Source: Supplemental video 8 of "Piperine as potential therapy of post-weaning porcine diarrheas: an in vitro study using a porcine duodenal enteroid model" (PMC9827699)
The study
The authors grow enteroids (mini-guts) from duodenal crypts of weaned piglets and use them to test how piperine, an alkaloid from black pepper, acts on processes linked to post-weaning diarrhea: oxidative stress, inflammation, barrier leakage and fluid secretion.

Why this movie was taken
It belongs to the fluid secretion experiments, in which the area of 3D enteroids is measured over time. Here the enteroids, embedded in Matrigel in a 48-well plate, receive 100 nM STa, a heat-stable enterotoxin of Escherichia coli, without piperine or any chloride channel inhibitor. Companion movies show vehicle alone and STa combined with piperine, GlyH-101, CFTRinh-172 or DIDS. Single panel, greyscale, with no fluorescent marker described; taken on a Cytation 5 imaging reader. One image every 5 min; the printed clock (h:min:s) runs from 0:00:00 to 3:00:00. Played at 5 frames per second. Scale bar 1000 µm.

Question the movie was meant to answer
Does the size or shape of the enteroids change during 3 h with STa toxin, and if so, when and in which enteroids?

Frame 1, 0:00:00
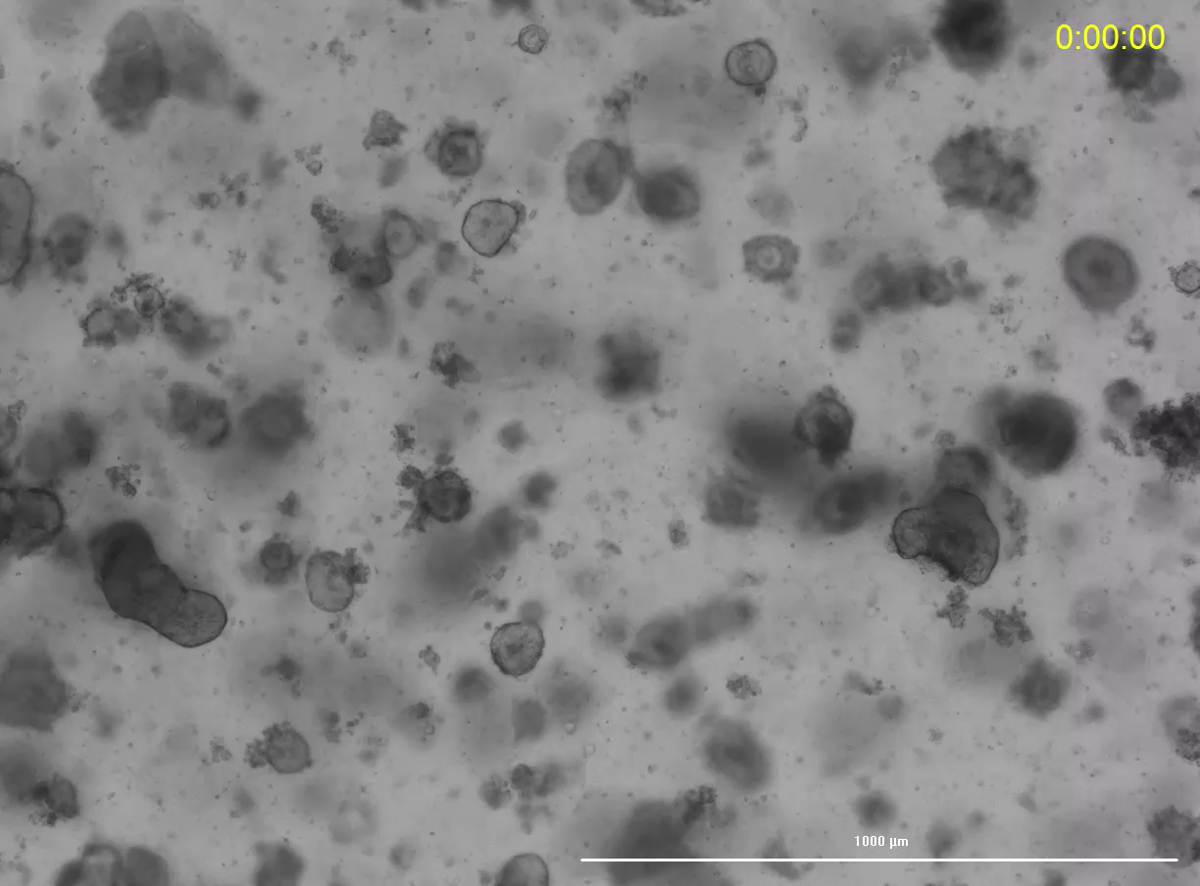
Each enteroid is a closed pouch of duodenal epithelium grown from piglet crypt cells. Its apical membrane normally faces the lumen and its basal side faces the Matrigel, while tight junctions between the cells retain the luminal fluid. The cells load chloride basolaterally through NKCC1 and release it apically through channels such as CFTR; sodium and water follow, so net secretion should inflate the pouch.

In intestinal epithelium, STa binds guanylyl cyclase C on the apical membrane. The resulting cGMP opens CFTR, largely through protein kinase G II, and inhibits sodium uptake by NHE3. Toxin added outside must therefore reach a receptor facing the lumen. This small peptide may leak across the epithelium, but its access could differ between enteroids and delay any response.

At time zero the population is already mixed. Some enteroids are rounded and pale, about 85–100 µm across, with a thin dark rim. That rim is the basal outline, not necessarily the whole wall: the pale interior could be fluid or tall, clear epithelium around a nearly closed lumen. One with debris on its flank shows a curved dark seam inside, probably its apical surfaces pressed together. A large thick-walled enteroid has only a dark centre, and a few larger ones are lobed and dense. Ragged clumps beside them are probably dead cells. A single frame cannot show secretion, and sharp-edged enteroids will be the best gauges of swelling.

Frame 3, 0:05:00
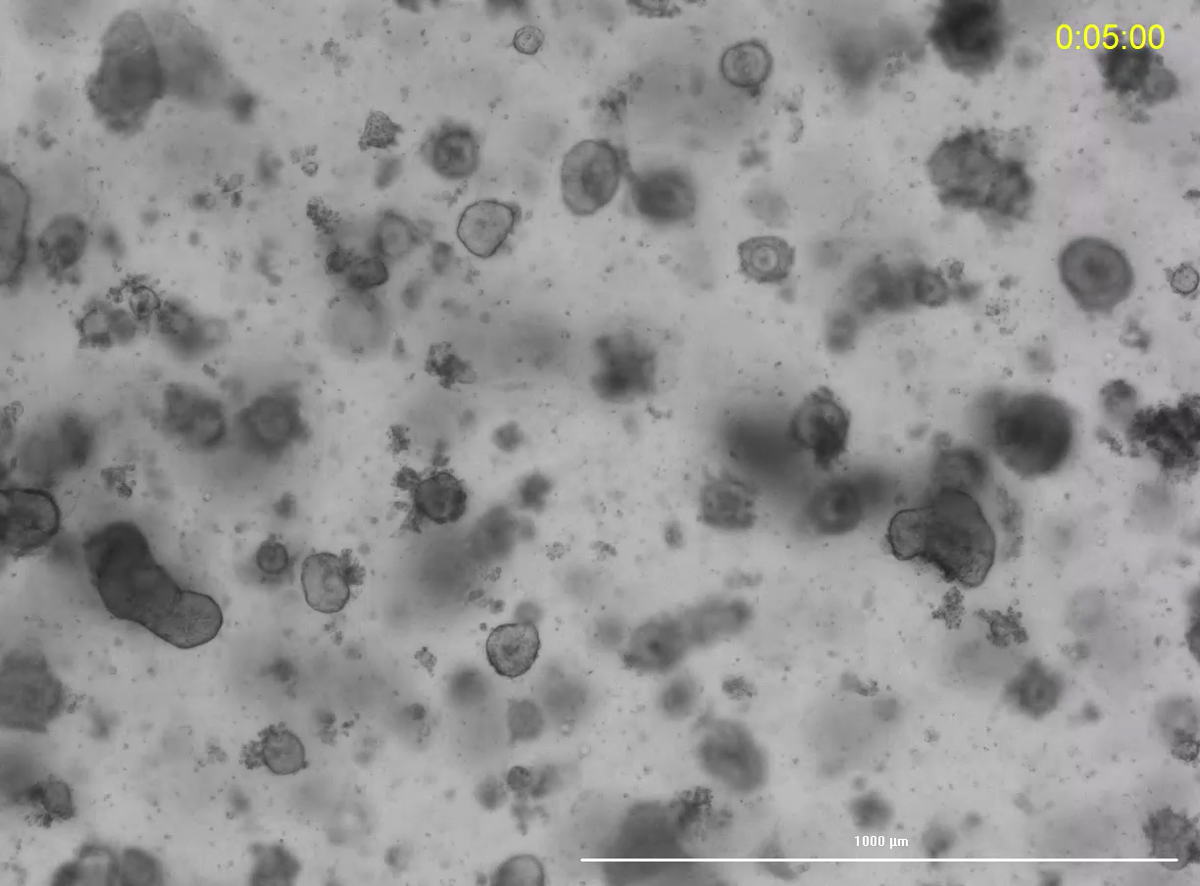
The enteroids have not visibly swollen in the first five minutes, so any secretion STa has triggered has not yet added enough fluid to stretch their walls. The sharp-edged, rounded cysts keep the same diameter and outline to within about a micrometre, and the lobed enteroids keep their contours. The whole population moves together by less than 10 µm and some rims sharpen, which fits a small stage and focus shift rather than swelling.

A lag is plausible. The peptide must diffuse through the Matrigel, probably over minutes to tens of minutes depending on depth, and then reach the luminal receptor. Even once cGMP opens CFTR, fluid must accumulate before the outer wall moves, and the first fluid would go into opening a closed lumen rather than widening the pouch. This early stability therefore does not separate undelivered toxin from slow secretion.

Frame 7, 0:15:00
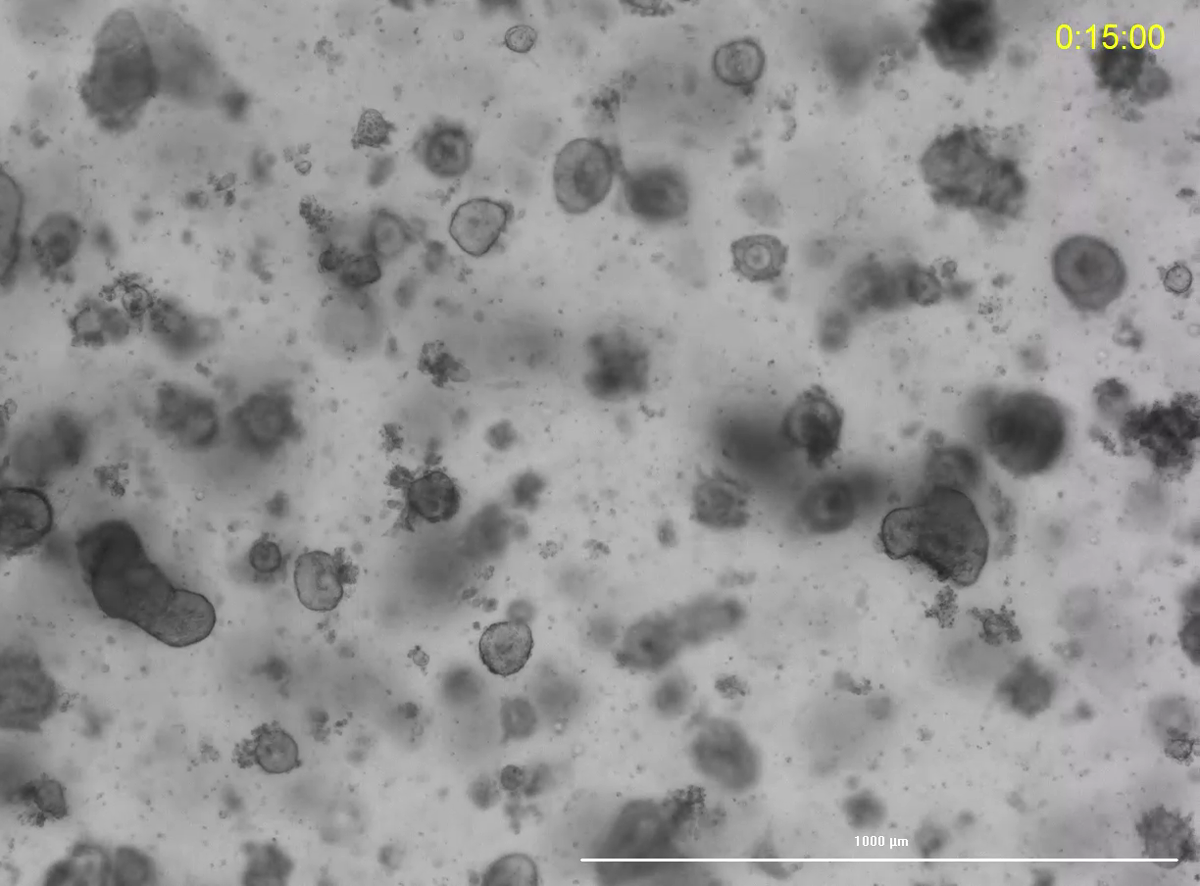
The enteroids still show no net swelling 15 minutes into STa exposure, so fluid gain, if any, remains too small to move their walls. The rounded cysts keep their diameters, the large thick-walled enteroid keeps its dark, unopened centre, and the large lobed ones keep the folds between their lobes, which rising luminal pressure would be expected to round out. The one possible exception is a small deep enteroid whose evenly dark interior now shows a faint pale slit, too slight and blurred to call a filling lumen. Enteroids and dead clumps shift together by roughly 12 µm, keeping their spacing, which points to stage movement rather than any epithelial movement.

The lag now covers a time in which a peptide of about 2 kDa could plausibly have reached at least the shallower enteroids, so slow passage across the tight junctions to luminal guanylyl cyclase C becomes a stronger candidate, though still a guess. Weak secretion into closed lumens is equally possible.

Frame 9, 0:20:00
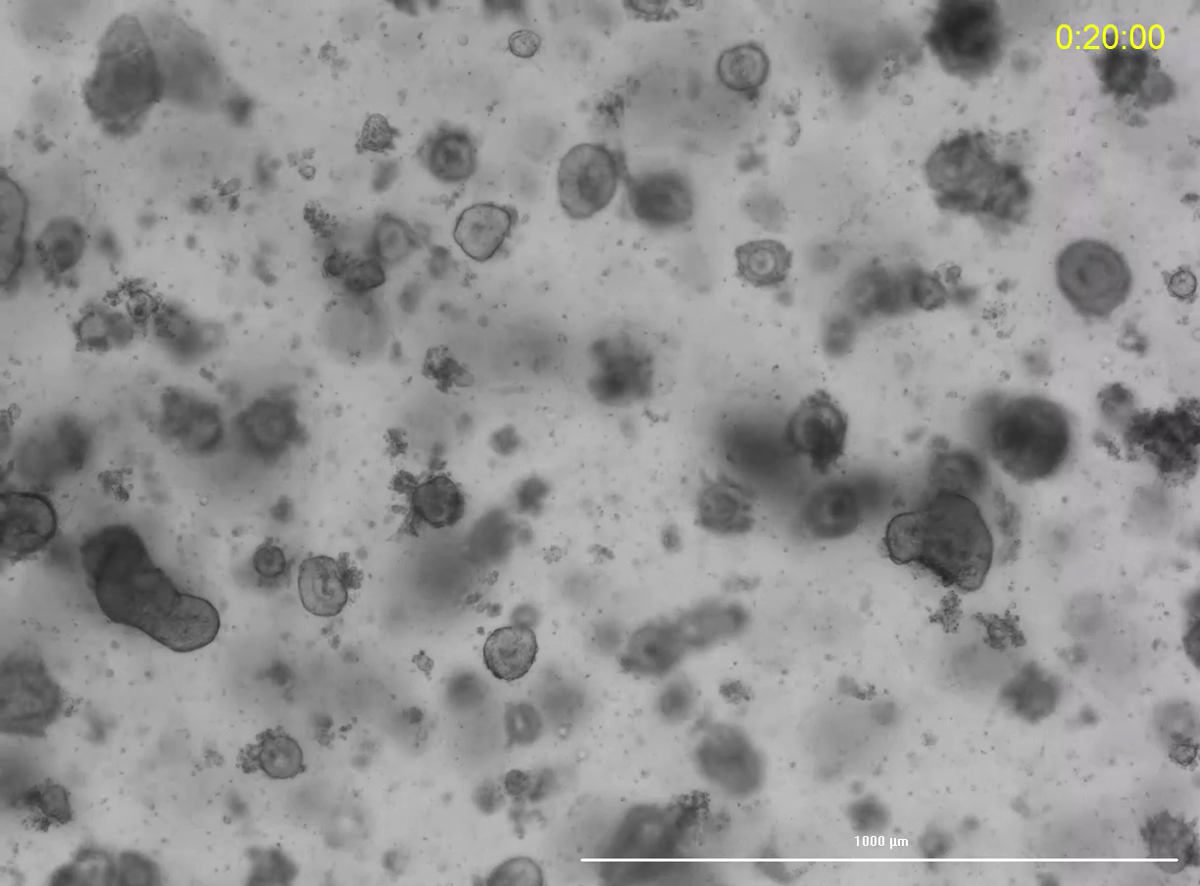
The first lumens may be starting to open at 20 minutes, although the enteroids have not yet widened. The cyst with debris on its flank now shows a sharper, longer comma-shaped seam, the faint slit in the small deep enteroid is paler, and the dark centre of the large thick-walled enteroid is breaking up into a ring. Fluid entering between apical surfaces that were pressed together would separate them like this before the outer wall moved. A slight focus change could contribute, because some neighbouring rims also look crisper.

The outer walls remain almost still: the slightly angular cyst stays about 96 µm wide and the tall oval enteroid about 115 µm, and the two-lobed enteroid keeps the notch beside its small lobe. Living enteroids and dead clumps again shift together by about 10 µm, as stage movement would give. The toxin may just be reaching its luminal receptor, or secretion may have begun earlier at a rate too slow to show; the outlines cannot distinguish these.

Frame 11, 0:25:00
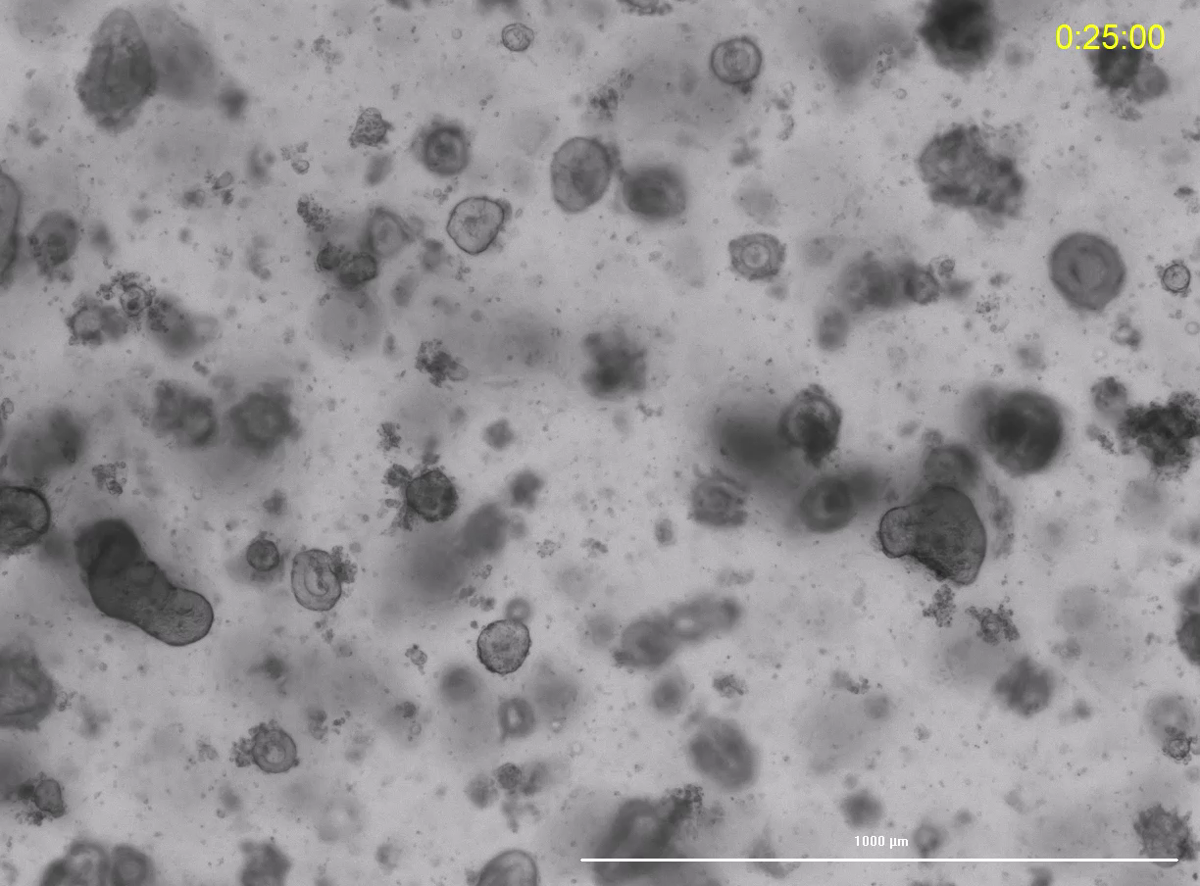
Several enteroids open their lumens between 20 and 25 minutes, the first clear sign that fluid is entering. The cyst with debris on its flank parts its seam into a pale crescent, the small deep enteroid's slit becomes a pale cavity about 20 µm across, a deeper oval enteroid shows a first pale streak, and the large thick-walled enteroid replaces its dark centre with a bounded cavity. Image sharpness also rises slightly everywhere, but sharper focus alone would not separate apical surfaces that were touching.

The outer walls have barely moved: the angular cyst is about 97 µm wide, the tall oval about 116 µm, and the flank-debris cyst about 2 µm wider than at the start. This order makes sense, because a closed lumen can take in fluid by unfolding its apical surface before the basal outline must stretch. Chloride secretion with water following best explains it. The movie does not report the channel or show that STa opened it. Everything shifts together by about 15 µm, which is stage movement.

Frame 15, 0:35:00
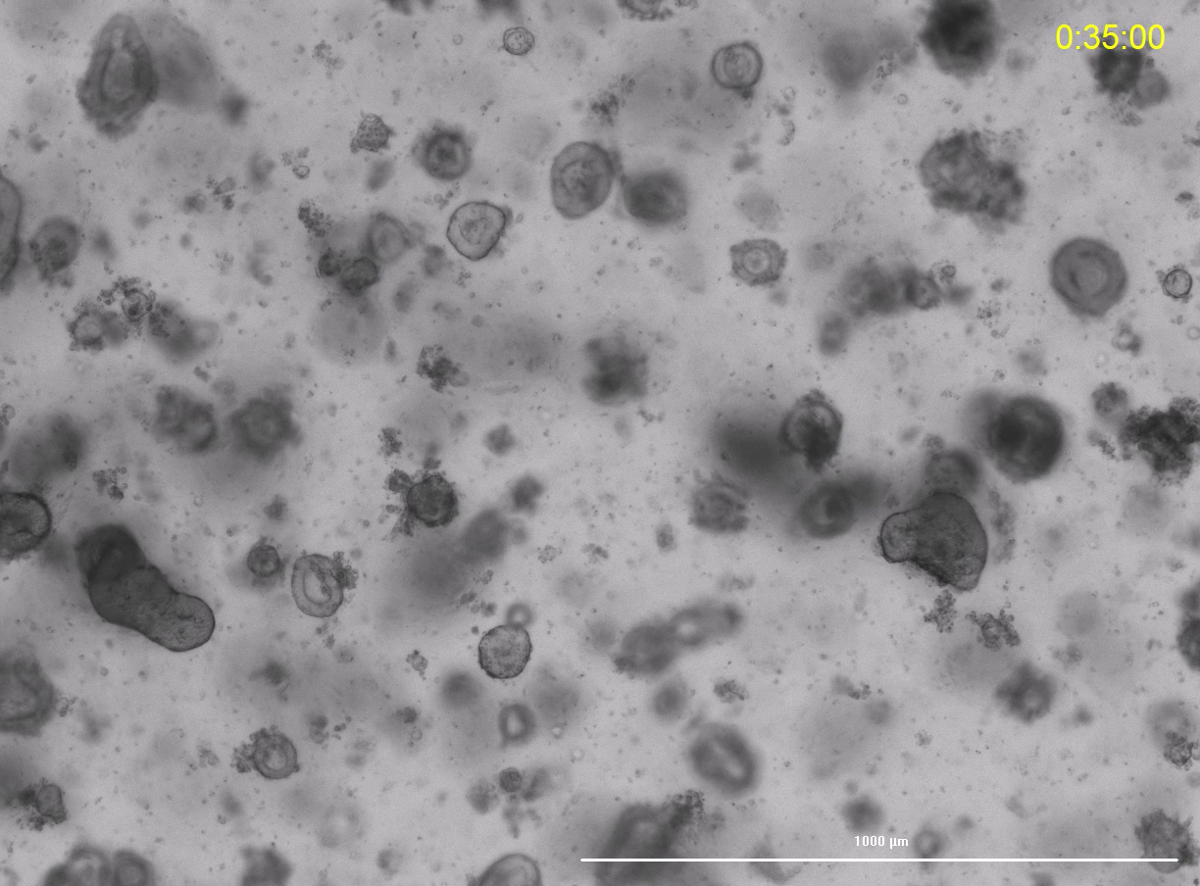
The enteroids' lumens keep filling and some outer walls now begin to move at 35 minutes. The tall oval enteroid has widened from about 116 to 119 µm and the flank-debris cyst to about 103 µm, while the pale cavity of the latter has grown from roughly 26 to 35 µm across since 25 minutes. The deeper oval enteroid has opened a broad pale slit, and the large thick-walled enteroid, now near 130 µm, holds a paler cavity about 55 µm across. The angular cyst has gained about 2 µm and shows a new inner line some 25 µm inside its rim: its apical surface, now separated by fluid.

So secretion outpaces absorption and leakage in these enteroids. Dead clumps keep their size and share the 10 µm stage shift. The response is uneven: the round clear cyst, a granular round cyst and several small ones have not widened. In other porcine enteroids, guanylin or toxin-containing E. coli supernatant in the medium also causes swelling within two hours (PMC8235647), so access from outside is not a complete barrier.

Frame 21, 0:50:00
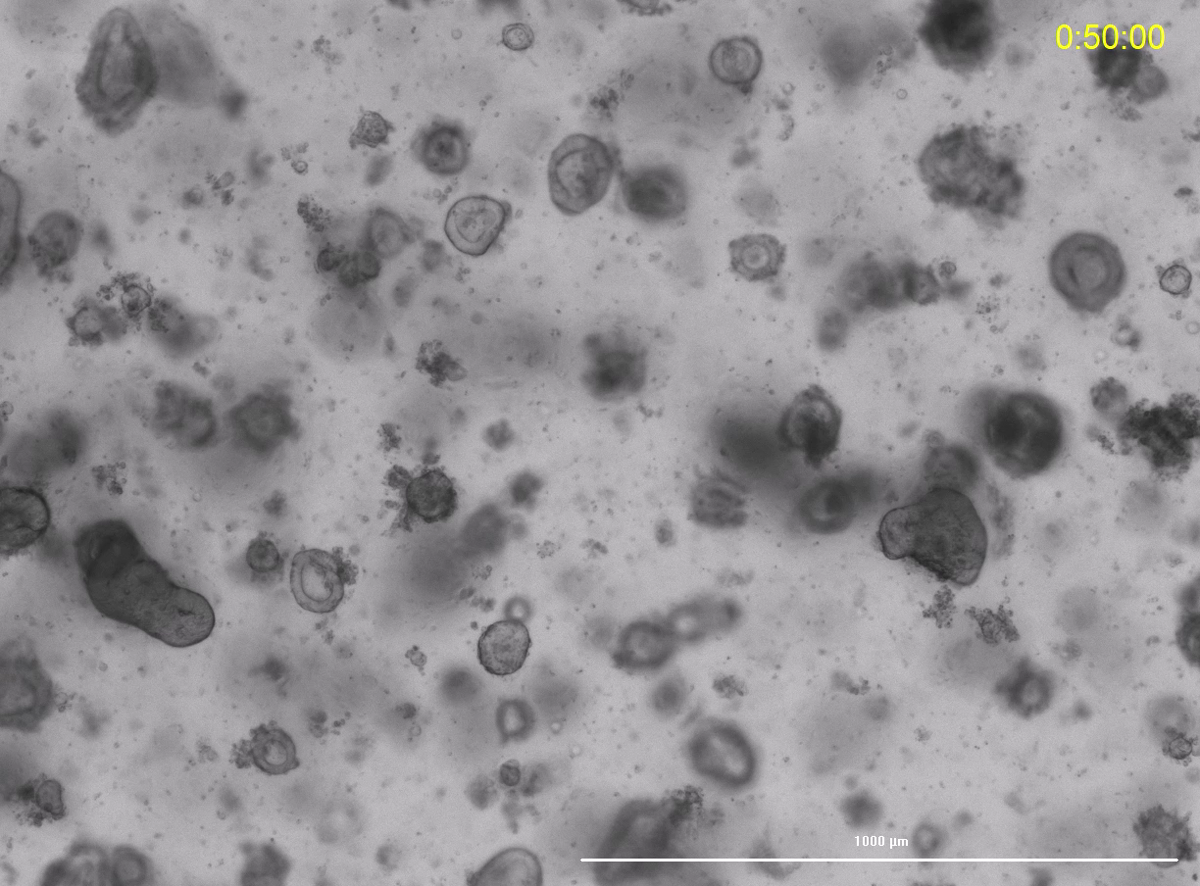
Net fluid entry is now widening a clear subset of enteroids at 50 minutes. The slightly angular cyst has grown to about 103 µm from 96 µm at the start, roughly a quarter more volume, and its epithelium has thinned to about 20 µm as it spreads over a larger lumen. The tall oval enteroid reaches about 122 µm around a large, well-bounded cavity, the flank-debris cyst about 105 µm, and the round clear cyst has just begun, at about 87 µm from 85. The deeper oval enteroid's slit has become a wide lumen, and a second deep enteroid has changed from evenly dark to ring-shaped.

The large thick-walled enteroid takes much of its fluid inside, its cavity near 58 µm while its outline grows only to about 131 µm. The granular round cyst and a small thick one with a ragged coat have not changed, and the dense two-lobed enteroid keeps its notch. Uneven toxin access, or uneven guanylyl cyclase C and CFTR levels, could produce such differences; both are guesses.

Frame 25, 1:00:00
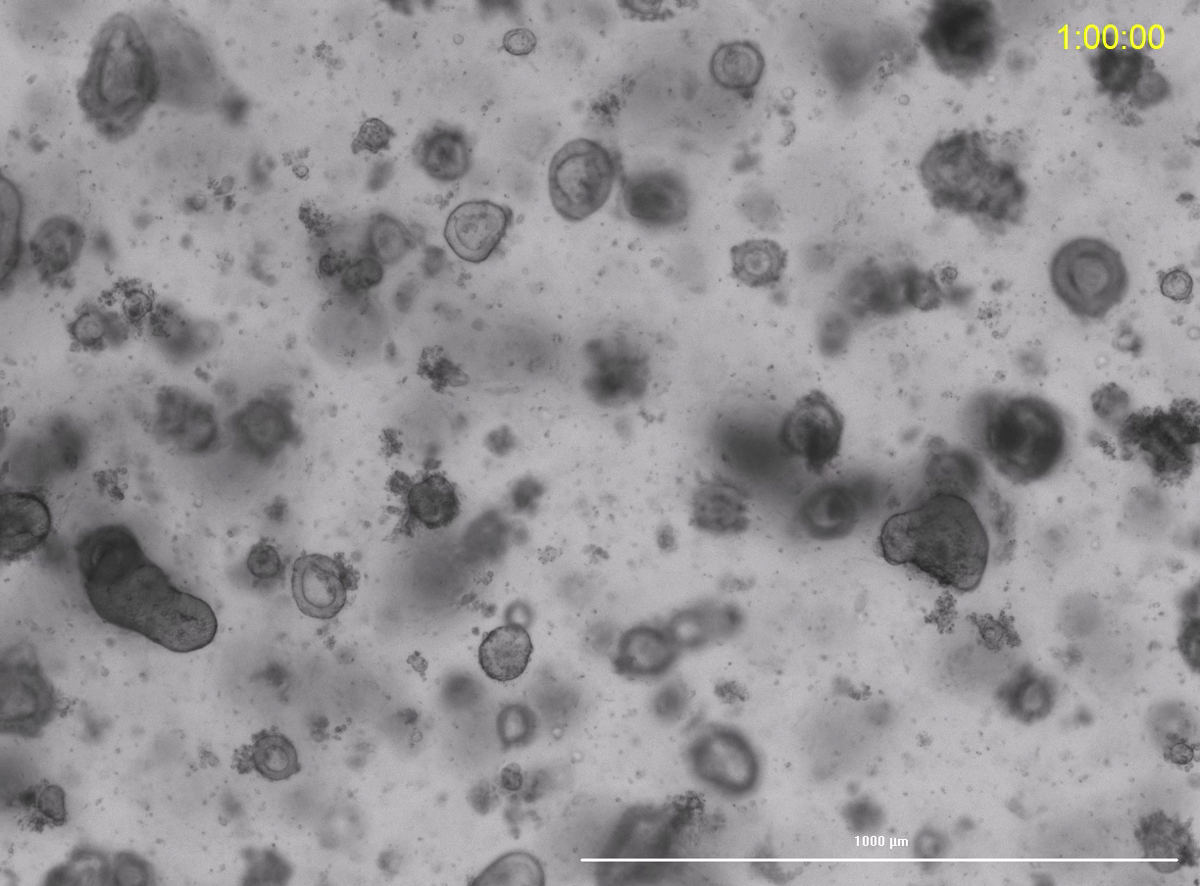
At one hour with STa, the responding enteroids are still taking in fluid and expanding slowly. The angular cyst has reached about 105 µm, the tall oval about 124 µm, the round clear cyst about 89 µm and the flank-debris cyst about 106 µm, each 1–2 µm wider than ten minutes ago. The deeper oval and the second deep enteroid have larger, clearer lumens. The large thick-walled enteroid stays near 131 µm and the granular round cyst has not begun to widen. Everything shares a stage shift of about 10 µm.

The start of visible filling near 20–25 minutes is later than with forskolin, which enters cells and raises cAMP directly: in the companion forskolin movie lumens open within 10–15 minutes and the cysts grow much larger. STa instead needs its luminal receptor, so slow passage across the tight junctions is a good guess for the delay, while lower guanylyl cyclase C or weaker cGMP signalling could limit the rate.

